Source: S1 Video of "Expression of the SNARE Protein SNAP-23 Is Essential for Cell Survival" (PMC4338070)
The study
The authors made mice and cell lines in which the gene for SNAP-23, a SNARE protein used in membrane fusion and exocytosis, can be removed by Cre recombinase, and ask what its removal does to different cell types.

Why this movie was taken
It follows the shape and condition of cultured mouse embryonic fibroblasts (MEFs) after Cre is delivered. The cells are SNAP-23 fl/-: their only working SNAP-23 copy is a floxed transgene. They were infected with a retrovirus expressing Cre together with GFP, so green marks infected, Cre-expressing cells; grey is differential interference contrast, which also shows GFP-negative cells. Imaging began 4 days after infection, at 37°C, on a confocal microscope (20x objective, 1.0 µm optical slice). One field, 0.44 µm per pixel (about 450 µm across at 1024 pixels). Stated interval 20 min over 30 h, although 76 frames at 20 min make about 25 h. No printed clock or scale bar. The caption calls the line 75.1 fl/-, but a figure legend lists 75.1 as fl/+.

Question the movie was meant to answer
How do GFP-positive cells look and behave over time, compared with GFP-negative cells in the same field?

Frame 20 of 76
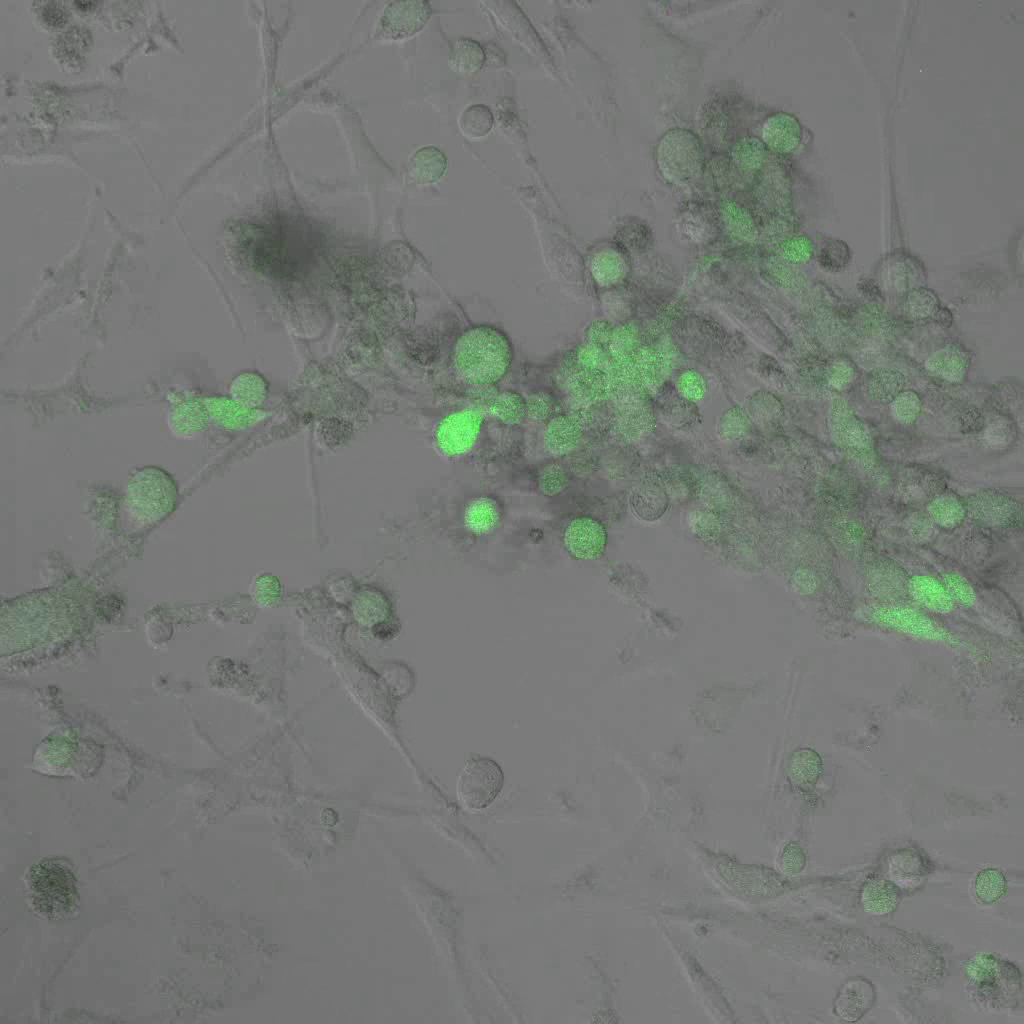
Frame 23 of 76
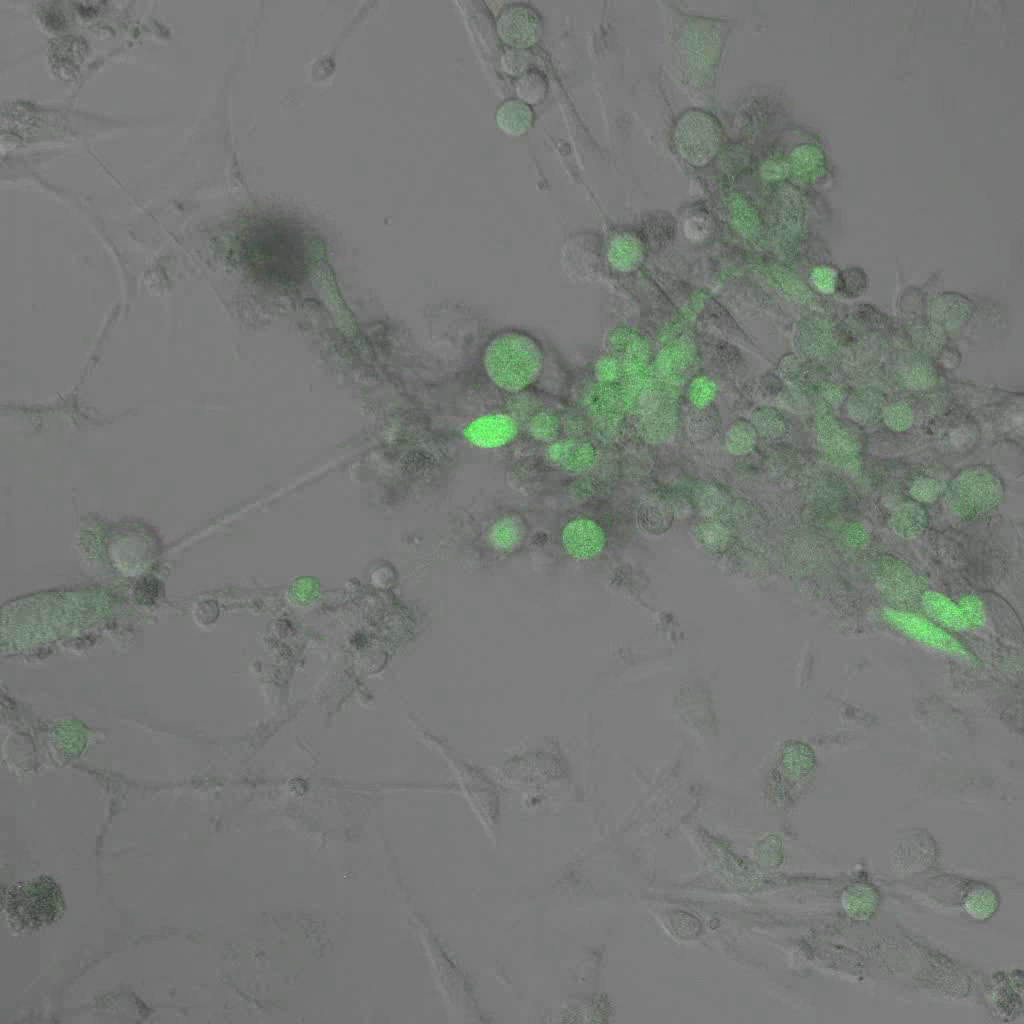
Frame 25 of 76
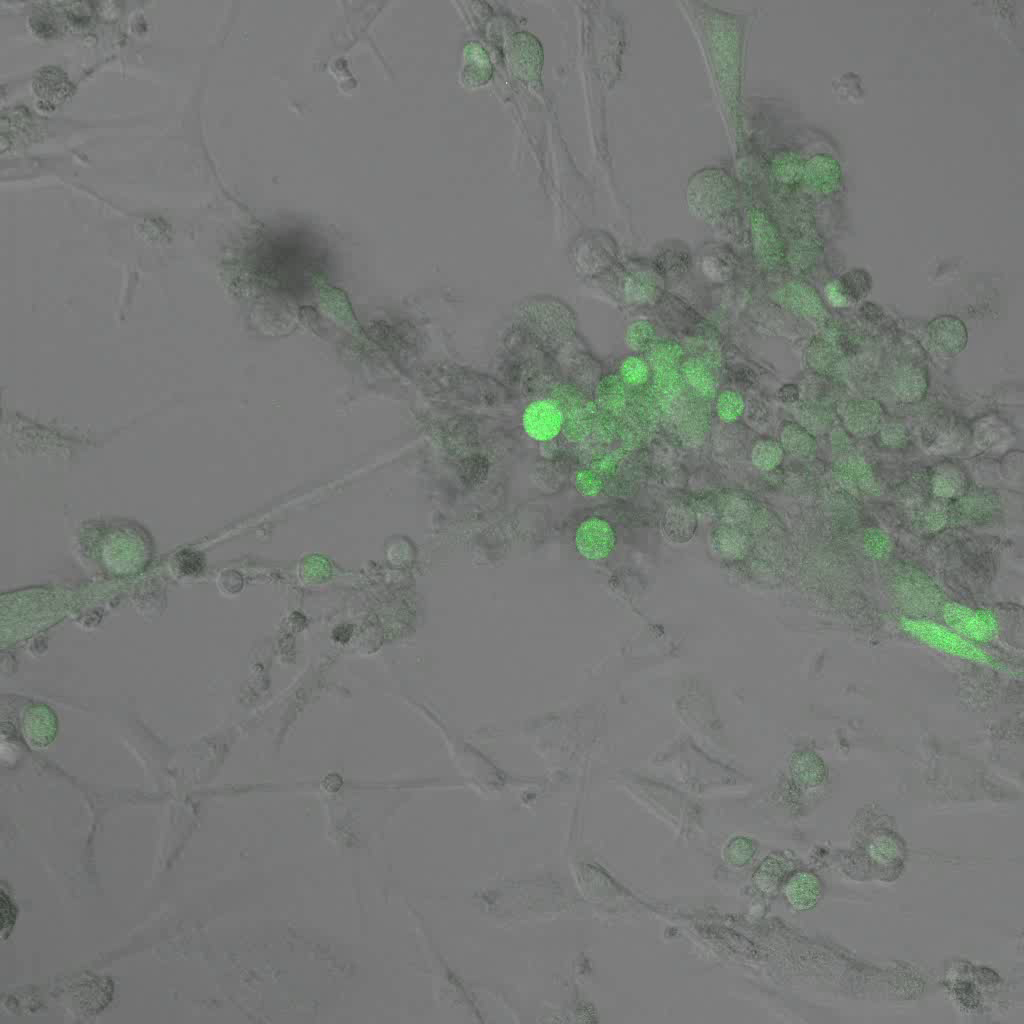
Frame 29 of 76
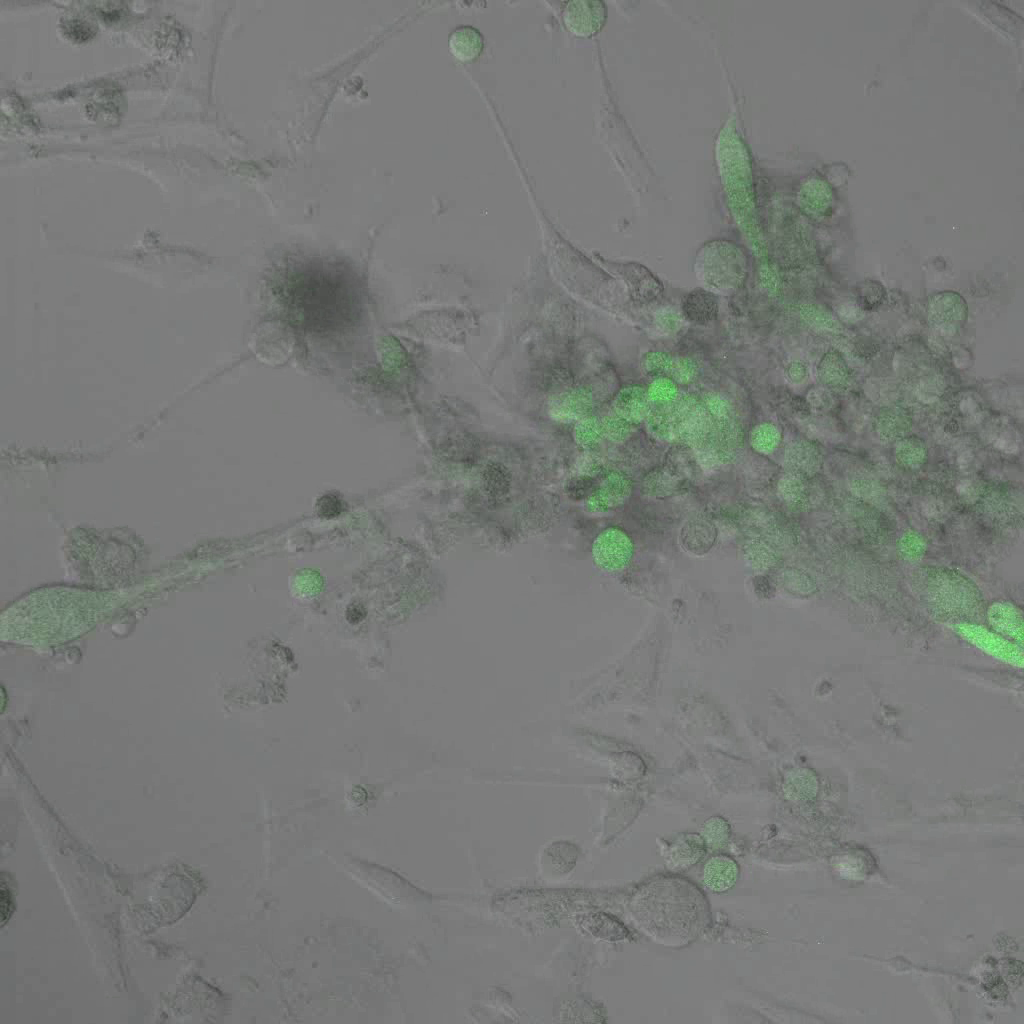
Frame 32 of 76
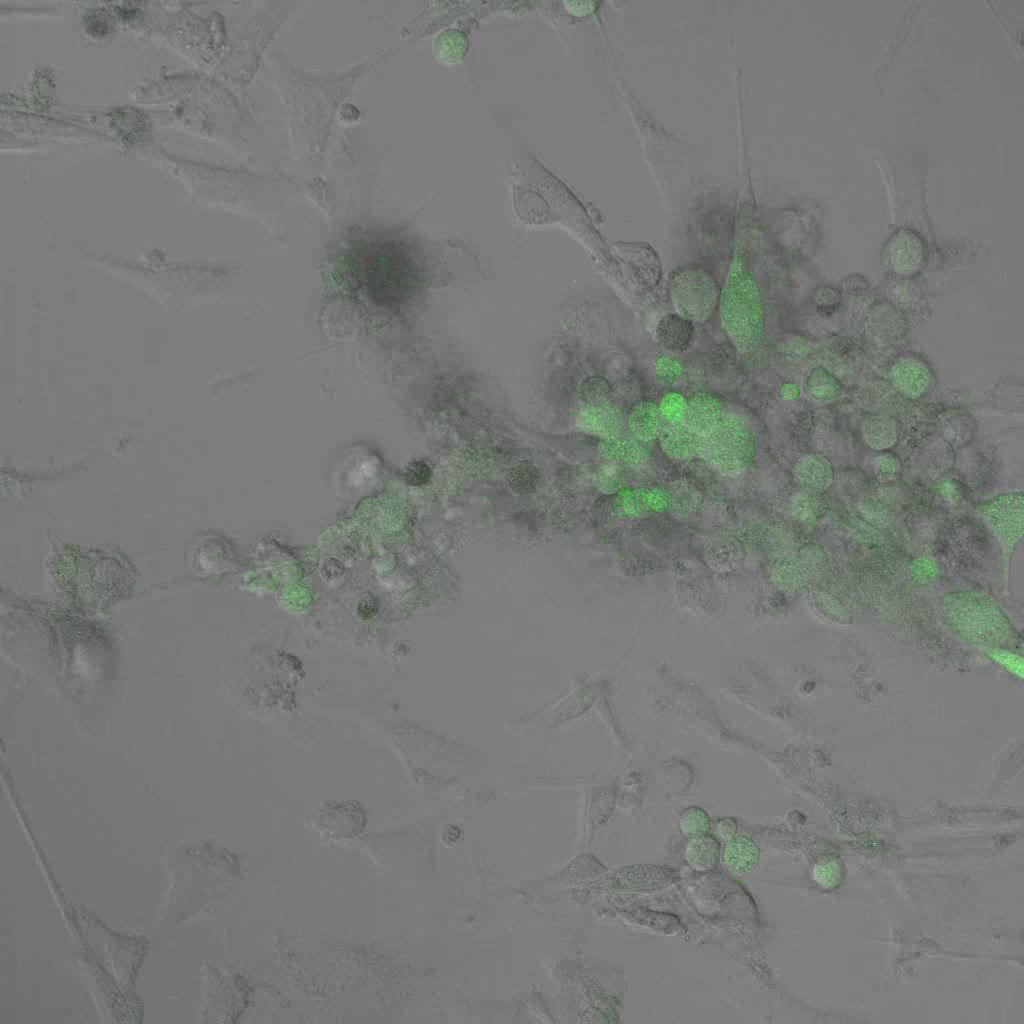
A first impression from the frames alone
Infected spheres stay smooth for hours, then lose GFP within about one interval without clear blebbing. Seen: the large clump sphere is smooth and GFP-filled through frame 23, then a pale dome by frame 24 that is still pale at 25-26. The strand sphere is round and GFP-filled from about frame 35 to 51, then irregular, granular and pale by 52-56. The left-strand sphere is bright at 67-68 and pale but sharply outlined at 69-71. Known: detached fibroblasts dying by classical anoikis usually bleb and fragment. Inference: a long, membrane-intact detached state followed by switch-like permeabilisation looks closer to lytic death or late necrosis than to typical apoptosis. The third case is strongest because its edge stays sharp. The first could be tilting out of the 1 µm slice, and 20 min sampling could miss blebbing.

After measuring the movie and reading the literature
Round dying cells burst; control cells too
Of three dying round cells said to lose their green colour suddenly, one clearly does, one only partly and one merely drifts through focus, and two cells in one control movie that keep a SNAP-23 gene copy lose theirs the same way.

The tests that would settle this, z-stacks, a membrane-impermeant dye and a caspase reporter, cannot be run on these movies. What can be checked is whether the sudden loss of GFP is real, and whether controls lack it. Of the three spheres named, one passes, one passes in part and one fails.

The first sphere passes. It is a smooth green ball from frame 1, steady at 39-48 units from frame 2 to 23, about seven hours. Between frames 23 and 24 it falls from 44 to 6 and stays low to frame 27. By eye it becomes a wider, grainy dome while the bright cell beneath stays sharp. My DIC numbers do not register that change, so some room remains for a tilt out of the slice.

The second sphere turns from a ball into a granular mass between frames 51 and 52, but GFP over a wider disc drops only a quarter. Sudden breakdown is fair; sudden GFP loss overstates it.

The third, called the strongest, is a focus effect. It is pale at frames 64-65, sixfold brighter at 68, pale again by 70, and a neighbour fades through focus nearby. Blebbing is not absent either: a green bleb and beaded fragments appear at frames 30-31.

The controls decide how special this is. In S5, SNAP-23 fl/+ with GFP-Cre, two of the round cells at the field edge lose GFP in one interval (97 to 3; 122 to 13) and leave granular ghosts that stay in place. Abrupt loss is therefore not specific to SNAP-23 loss. The large S5 sphere had been round for only about three frames, so the control does not match the long sealed stage. S2 has one probable case with a faint ghost. S6 showed none at low zoom in alternate frames, and S3 and S4 carry no GFP. No rate was obtained; tracking was too fragmented.

The paper reports shrivelling, clumping, PI loss and Annexin V, and leaves the mechanism open. It does not describe the burst. A sealed, Annexin V positive stage followed by membrane failure is known as secondary necrosis; the nearest paper opened is PMC5216131, with related content loss and rupture in PMC8720079 and PMC9754625. Primary lytic death is not excluded, but nothing here favours it. The three cells with clear abrupt loss (one in S1, two in S5) support an ordinary reading; cause and mechanism are untested.

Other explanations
1. Focus or tilt in a 1 µm slice. T3: about 95%, GFP rises sixfold and falls back. A: about 15%; against it, loss does not reverse in frames 24-27, the ghost is wider and grainy, and the neighbour stays in focus; for it, there is no z-stack and no numerical DIC change. S5: about 5%, ghosts stay at the same place and in focus through frame 28.
2. Primary lytic death (necroptosis, pyroptosis-like): about 10-15%. Smooth spheres fit. Annexin V+/PI- fits apoptosis but is not specific; 20 min sampling misses brief blebbing, and some blebs are seen (S5 neighbour has a granular bulge at frames 21-23).
3. SNAP-23-specific fragility: about 5%. Abrupt loss occurs in 2 fl/+ cells of S5; rates and sealed times were not compared.
4. Bleaching or gain change: rejected; A is stable for 23 frames and neighbours stay bright at the time of loss.

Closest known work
Nearest: PMC5216131 (opened, passages). Apoptotic cells not cleared in vitro go on to swelling and lysis; caspase-3-cleaved DFNA5/GSDME drives it; 2 min time-lapse shows blebbing then secondary necrosis in macrophages. Same: sealed dying cell, then lysis. Differs: macrophages and 293T, LDH readout, no SNAP-23. What is left as new: only that rounded MEFs in this dataset show it, with and without SNAP-23 loss, which is no new principle.
PMC8720079 (opened, passages): lytic (SYTOX high) apoptotic L929 cells lose almost all loaded dextran of every size.
PMC12697764 (opened, passages): secondary necrosis after caspase activation can occur without GSDME (HeLa time-lapse with blebbing).
PMC9754625 (opened, passages): NINJ1 executes post-apoptosis rupture in macrophages.
PMC4338070 (source, opened): population PI and Annexin V, no single-cell step.
Searches on SNAP-23 loss and lytic death returned nothing closer in titles and openings.

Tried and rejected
Automatic tracking of GFP blobs in S1 and S2 (384 and 951 tracks; 107 and 211 qualifying ends), the 24 brightest ends of each inspected: most looked like linking breaks, cells moving off or field movement, so no event rate is given. DIC rim and SD as rupture measures: they did not separate before from after. S1 frames 15-16 at (120,386): 95.6 to a faint shade; rupture and lift-off not separable, frame 16 value contaminated by a neighbour. S1 (407,561) fades gradually, may be focus. S2 (529,549) automatic values (134 to 91) are set by bright neighbours and not used. Bleaching rejected.

